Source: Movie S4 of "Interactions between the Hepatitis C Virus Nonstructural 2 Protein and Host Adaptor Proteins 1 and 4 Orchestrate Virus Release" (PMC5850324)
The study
The authors ask which viral proteins bind the host adaptor protein (AP) complexes, which sort cargo into transport vesicles, and what these complexes do late in the HCV life cycle. They work in cultured human Huh7.5 hepatoma cells.

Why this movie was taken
It is one of a set of live-cell movies comparing normal and mutant virus. Here the virus carries the Y136A mutation, in a tyrosine-based (YXXØ) motif of the core protein that earlier work linked to AP-2 binding and virus assembly. Core has a tetracysteine tag (TC-core) labelled with the biarsenical dye FlAsH (green). AP-4 is fused to mCherry (red); overlap looks yellow. Cells were infected, transfected with AP-4-mCherry and imaged at 72 h postinfection. The file is one small cropped field, 71 by 70 pixels, 22 frames. Frame interval and scale are not given in the main text, and no clock or scale bar is seen in the two frames checked.

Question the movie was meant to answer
With this core mutation, how do core puncta and AP-4 relate in position and movement over time?

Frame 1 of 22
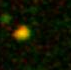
In this infected hepatoma cell, AP-4 and Y136A mutant core already share a site: one bright punctum carries both mCherry and FlAsH signal, while a dimmer core punctum nearby has little AP-4. Core is the HCV capsid protein. From other work, it gathers on lipid droplets and is passed to assembly sites on the adjoining ER, where particles bud into the lumen and then leave by the secretory route. AP-4 is a cytosolic four-subunit adaptor that normally coats membranes at the trans-Golgi network and selects cargo for export vesicles, without clathrin (PMC6160451). A budded particle would be hidden from it by the vesicle membrane, so any link there would need a membrane-spanning partner.

Y136A damages a motif that AP-2 would read through its μ subunit. In earlier work with this mutation, no infectious virus was detected inside or outside cells, more core sat on lipid droplets and less lay at the trans-Golgi network (PMC3420927), so the core here is probably mostly unassembled. The test is whether core and AP-4 still keep company, and move together, without the motif. In the shared punctum the signals overlap almost completely, with AP-4 dominating one edge and core the opposite one. That would suit neighbouring domains of one carrier or two structures pressed together, though a small channel offset could mimic it. One frame shows proximity, not binding; joint movement would strengthen the case for a shared carrier.

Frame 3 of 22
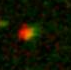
Both AP-4 and core leave their starting place, and core gets further, so the pair begins to move and to come apart at the same step. AP-4 advances by about 0.4 of the punctum's width and core by about twice that, away from the neighbouring core punctum. At frame 2 the signals were still almost superimposed and still; now only a narrow zone is shared, and core has dimmed while AP-4 has not.

One carrier stretching or turning, with its core-rich part ahead, would explain this, as would two touching structures moving at different speeds. A fixed channel offset cannot explain a gap that opens in one step, but a carrier that starts to move between sequential exposures would appear with one label ahead of the other. Core's dimming may reflect a shift out of focus or FlAsH bleaching rather than loss of protein.

The neighbouring core punctum, which now has some AP-4 at its side, hardly moves during this step, so the whole cytoplasm is not drifting along with the pair. Partial separation weakens the case for stable joint transport, but cannot yet be blamed on Y136A, since wild-type core might do the same.

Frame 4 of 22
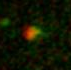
AP-4 and core advance together, and AP-4 gains slightly on core. Each moves by about 0.4 of a punctum width in the same direction; AP-4's step is a little longer, so the two signals overlap over a larger area again and the separation at frame 3 was not the start of a lasting split. Core is still offset toward the leading side, where the shared signal narrows into a short projection; a fainter core-only streak beyond it is barely above background.

A joint step of similar length favours a shared path, perhaps one carrier whose core-rich end leads. AP-4 now lies almost exactly where core lay at frame 3, however, which is also what a single moving carrier would show if core were exposed later than AP-4 in each cycle. Two separate structures jostling in the same crowded cytoplasm are a further possibility. The neighbouring core punctum shifts slightly the same way, but much less, so drift alone is unlikely to explain the move. AP-4 is dimmer, which may mean defocus or bleaching rather than coat loss. At this site, Y136A core has not lost its association with AP-4.

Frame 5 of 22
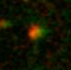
Core and AP-4 advance again in the same direction, still touching, and the gap between them keeps closing. AP-4 is more compact, so it looks brighter, but its total signal has not risen since frame 4. Core is still ahead, with a thin extension on the leading side, and its centre is now about a third of a punctum width from AP-4's, against half a width at frame 3.

The neighbouring core punctum changes the interpretation. AP-4 shows clearly beside it, at the edge of the crop, and weaker AP-4 was already there at frames 2 and 3, so it may be a second site where mutant core repeatedly meets AP-4. Its AP-4 lies on the same side of core as in the main pair.

Two carriers could share an orientation, but an offset between the two channels would also place core on the same side of AP-4 at both sites. That makes the direction of the core-AP-4 gap weak evidence for a carrier with separate domains. The advance itself is firmer: the neighbour's core barely moves while the main pair travels. Continued proximity despite Y136A still holds.

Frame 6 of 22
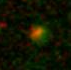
AP-4 and mutant core take another, shorter joint step, keeping nearly the same spacing as at frame 5. The AP-4 body carries FlAsH signal across most of its length, while core has become broader and remains as a dim rim on the leading side. Since the one-step opening at frame 3, the gap has narrowed steadily as the pair slowed, rather than opening and closing. A moving carrier whose two labels are exposed one after the other would behave this way, because the apparent lead of one label shrinks with speed. A carrier that stretched as it set off and then relaxed would look the same.

The neighbouring site behaves differently: AP-4 remains, but core has gone from the place it occupied at frame 5, with only a trace on another side at the crop edge. Core there may have moved away or left focus. The surviving AP-4 shows almost nothing in the FlAsH channel, so leakage of the mCherry signal cannot account for the core signal in the main pair. Y136A core therefore stays with AP-4 at one site, while at the second a contact that had recurred since frame 2 is broken or hidden.

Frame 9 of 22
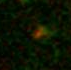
The main AP-4/core pair slows to a creep and fades almost in place, without coming apart. Core weakens first, over frames 7 and 8, while the AP-4 body is still bright; AP-4 then drops sharply by frame 9, leaving a small AP-4-rich spot with a dim mixed arm reaching toward the core side. Core keeps to the same side of AP-4 and at much the same spacing throughout. Since the pair is now almost still, a lag between exposures no longer explains that spacing, which suits two domains of one carrier, two structures held together, or a standing channel offset.

The carrier probably tilted or sank out of the focal plane, core end first. Bleaching could add to the loss, while AP-4 uncoating could explain only the mCherry drop. Slowing without separation supports persistent association despite Y136A, but a parked pair says little about joint transport.

The neighbouring AP-4 is gone from frame 7 onward, one frame after its core. Both vanished at the crop edge, so they may have left the field or the focal plane separately or as one structure; the movie does not show which.

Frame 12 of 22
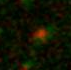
The shared site regains some signal, with AP-4 and mutant core recovering together before their overlap shrinks again. By frame 10 core overlaps most of the AP-4 body, and by frame 11 the mixed body is more compact and peaks brighter. The joint rise cannot come from bleaching or AP-4 uncoating; a carrier tilting or drifting through the focal plane fits better. The recovery is partial, though: AP-4 returns to only about 60% of its frame 6–7 level and core to roughly three quarters, so bleaching or material lost from focus probably adds to the longer decline.

At frame 12 AP-4 becomes compact and bright, with a dim tail pointing away from core, while core thins to weak patches along the leading side and beneath. The carrier may be stretching or turning, or a second AP-4 structure may lie behind it.

Another AP-4/core contact appears at the crop edge in frame 12, its core offset partly to the same side. As at frame 5, an offset between exposures could therefore exaggerate the gap. The main pair has barely travelled, so Y136A core's continued proximity to AP-4 is supported, but joint transport is not.

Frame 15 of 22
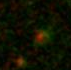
A second site now keeps mutant core and AP-4 together while it moves. The contact at the crop edge enters the field, both labels shifting the same way between frames 12 and 13 by over half the main punctum's width, then slowing and nearly stopping by frame 15. At frame 13 core sits between AP-4 patches, at frame 14 core is dim and AP-4 clearer, and by frame 15 the two overlap as a compact mixed punctum with core along one flank. Its longest step runs mostly sideways, with only a small net approach to the main pair, which barely moves, so drift of the whole field cannot explain it. This is another hint of joint transport, though one short step beginning at the crop edge could also be passive jostling.

In the main pair, AP-4 goes from compact to elongated and back to compact, with dim core along the same flank, as a turning or flexing carrier would. At frame 15 both sites show core on that flank, so a channel shift may still contribute, but the main pair's gap is more than twice the second site's and cannot be wholly that. Y136A evidently does not abolish proximity to AP-4, but binding remains untested.

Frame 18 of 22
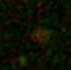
At the second site, mutant core and AP-4 rearrange while staying in contact. AP-4 lies on one side of a mixed spot at frames 16 and 17, but by frame 18 core has swung round to the flank nearer the main pair, leaving a smaller, dim AP-4 spot behind. The main pair's core still extends mainly along its usual flank, so a channel shift common to the field cannot explain both arrangements. A tumbling carrier could, as could core beginning to slip off AP-4. The site barely travels, so the earlier hint of joint transport gains no support.

In the main pair, AP-4 broadens toward core at frame 16, when core still spreads well beyond it. At frame 17 much of the remaining core lies within the AP-4 body, with a small separate spot on its usual flank, and by frame 18 AP-4 is dim and patchy with core among it. Overlap therefore grows as both signals fall, as expected if the carrier turns end-on while leaving focus, though the structure may be spreading or coming apart and both signals are near noise.

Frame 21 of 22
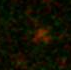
At the second site, mutant core and AP-4 come back together instead of parting. By frame 19 they form one compact mixed punctum, which argues against the slipping-off considered at frame 18. At frame 20 AP-4 and core separate slightly again, with core now on the side away from the main pair, and by frame 21 both have faded almost to background with little travel. Joint fading suits a tumbling carrier leaving focus, though it could have dispersed.

The main pair opens and closes again. Core spreads along its usual flank at frames 19 and 20, its centre half a punctum width or more from a narrow AP-4 band, as far as at any time in the movie so far. At frame 21 AP-4 brightens and forks into the area core held, and the remaining core contracts to a weak compact signal lying on the AP-4 body rather than beside it. AP-4's recovery makes disassembly at frame 18 unlikely. The fork may be a cluster of small AP-4 carriers or a tubule seen from a new angle, but the signal is near noise. Y136A core still keeps company with AP-4, without clear directed transport.

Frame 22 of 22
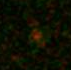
The main site's AP-4 gathers into a compact body, withdrawn by about half a punctum width from the flank where it forked at frame 21, with a smaller AP-4 spot still close by. Mutant core shifts back with it: weak, diffuse core signal spreads across and around the AP-4 body, clearly above background and no weaker there than over the previous few frames. AP-4 looks almost alone in the merged signal because core is so dim, not because core has left. Dim mixed signal between the two AP-4 parts would suit a tubule with a swollen end or a cluster of small carriers shifting through focus; one near-noise frame cannot show fission. The second site has not convincingly returned; a faint AP-4 spot near its last place is displaced sideways in the same direction as the main site, so some of this last shift may be drift.

Across the movie, Y136A core stays near AP-4 through repeated changes in overlap, while the main pair makes an early advance and then mostly lingers. The mutation therefore does not abolish proximity, but sustained joint transport is not shown. Whether it slows or weakens the partnership needs wild-type tracks at known intervals, and direct binding needs a biochemical test.

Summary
HCV core forms the capsid. From other work, core gathers on lipid droplets, particles bud into the ER, and virions leave by the secretory route. AP-4 sorts cargo on the cytosolic face of trans-Golgi membranes, so it could contact an enclosed virion only through a membrane-spanning partner. Y136A gave no detectable infectious virus in earlier work (PMC3420927), so this core is probably mostly unassembled. In this cell, Y136A core and AP-4 share a bright punctum at frames 1–2. The pair then advances by about one and a half punctum widths, slowing by frame 7. Core jumps ahead at frame 3, and the gap closes steadily to frame 6. The pair then lingers. Both signals fade by frame 9 and partly recover by frames 10–11, probably through focus changes on top of bleaching. A second AP-4/core site appears at frame 12, takes one short, mostly sideways joint step by frame 13, rearranges at frames 16–20 and fades by frame 21. In the main pair the gap is widest at frames 19–20 and closes at frame 21. At frame 22 AP-4 is compact, with weak core still across it. A tumbling or flexible carrier would explain much of this, but so would two structures held close together.

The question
The movie answers this partly. Y136A core can still meet AP-4: in the main pair the signals nearly coincide at frames 1–2 and overlap well at frames 6, 10–11 and 21, and the second site forms a mixed punctum at frames 15 and 19. Core's centre usually lies to one side of AP-4, at up to about half a punctum width. Their movement is shared from frame 2 to frame 7, in one direction and relative to a nearly still neighbour; little net travel follows. Early joint movement is therefore supported, while sustained transport is not shown. In the paper's wild-type movies, one pair creeps and another travels much further; in its NS2-deleted movie the pair stays put. One example of each, with no known interval or scale, cannot rank the mutants. Dim signal, bleaching and possible channel offsets limit the evidence. Proximity does not establish binding.

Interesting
1. Core leads AP-4 during the early advance (frames 3–5). This could mean a carrier with separate AP-4 and cargo domains, but confidence is low. In the travelling wild-type pair core also leads, and it changes sides when the direction reverses, as a delay between exposures would produce. The stationary NS2-deleted pair has a standing offset to the same side as here. Simultaneous two-channel imaging with bead registration, then correlative electron microscopy, would test it.

2. The main pair advances, then lingers from about frame 7. It may have lost its motor or docked at a membrane. Wild-type core puncta also stop, start and reverse along microtubules (PMC3252379), so a pause need not be a mutant defect. I am moderately sure of the slowing but not of its cause. Labelling microtubules and Golgi or endosomal membranes, with and without nocodazole, would separate tethering from lost transport.

3. Core signal falls to about a quarter of its starting level while AP-4 remains easier to see, yet core is still detectable on the AP-4 body at frame 22. Bleaching and defocus are the simplest causes, since biarsenical dyes on core bleach quickly (PMC3252379). AP-4 lasting throughout is notable, because its coat is thought to leave soon after a vesicle buds (PMC6160451); this punctum may be a longer-lived membrane or a cluster rather than one free vesicle. Confidence is low. Z-stacks, bleaching controls and a more photostable core tag, compared with wild-type virus, would help.

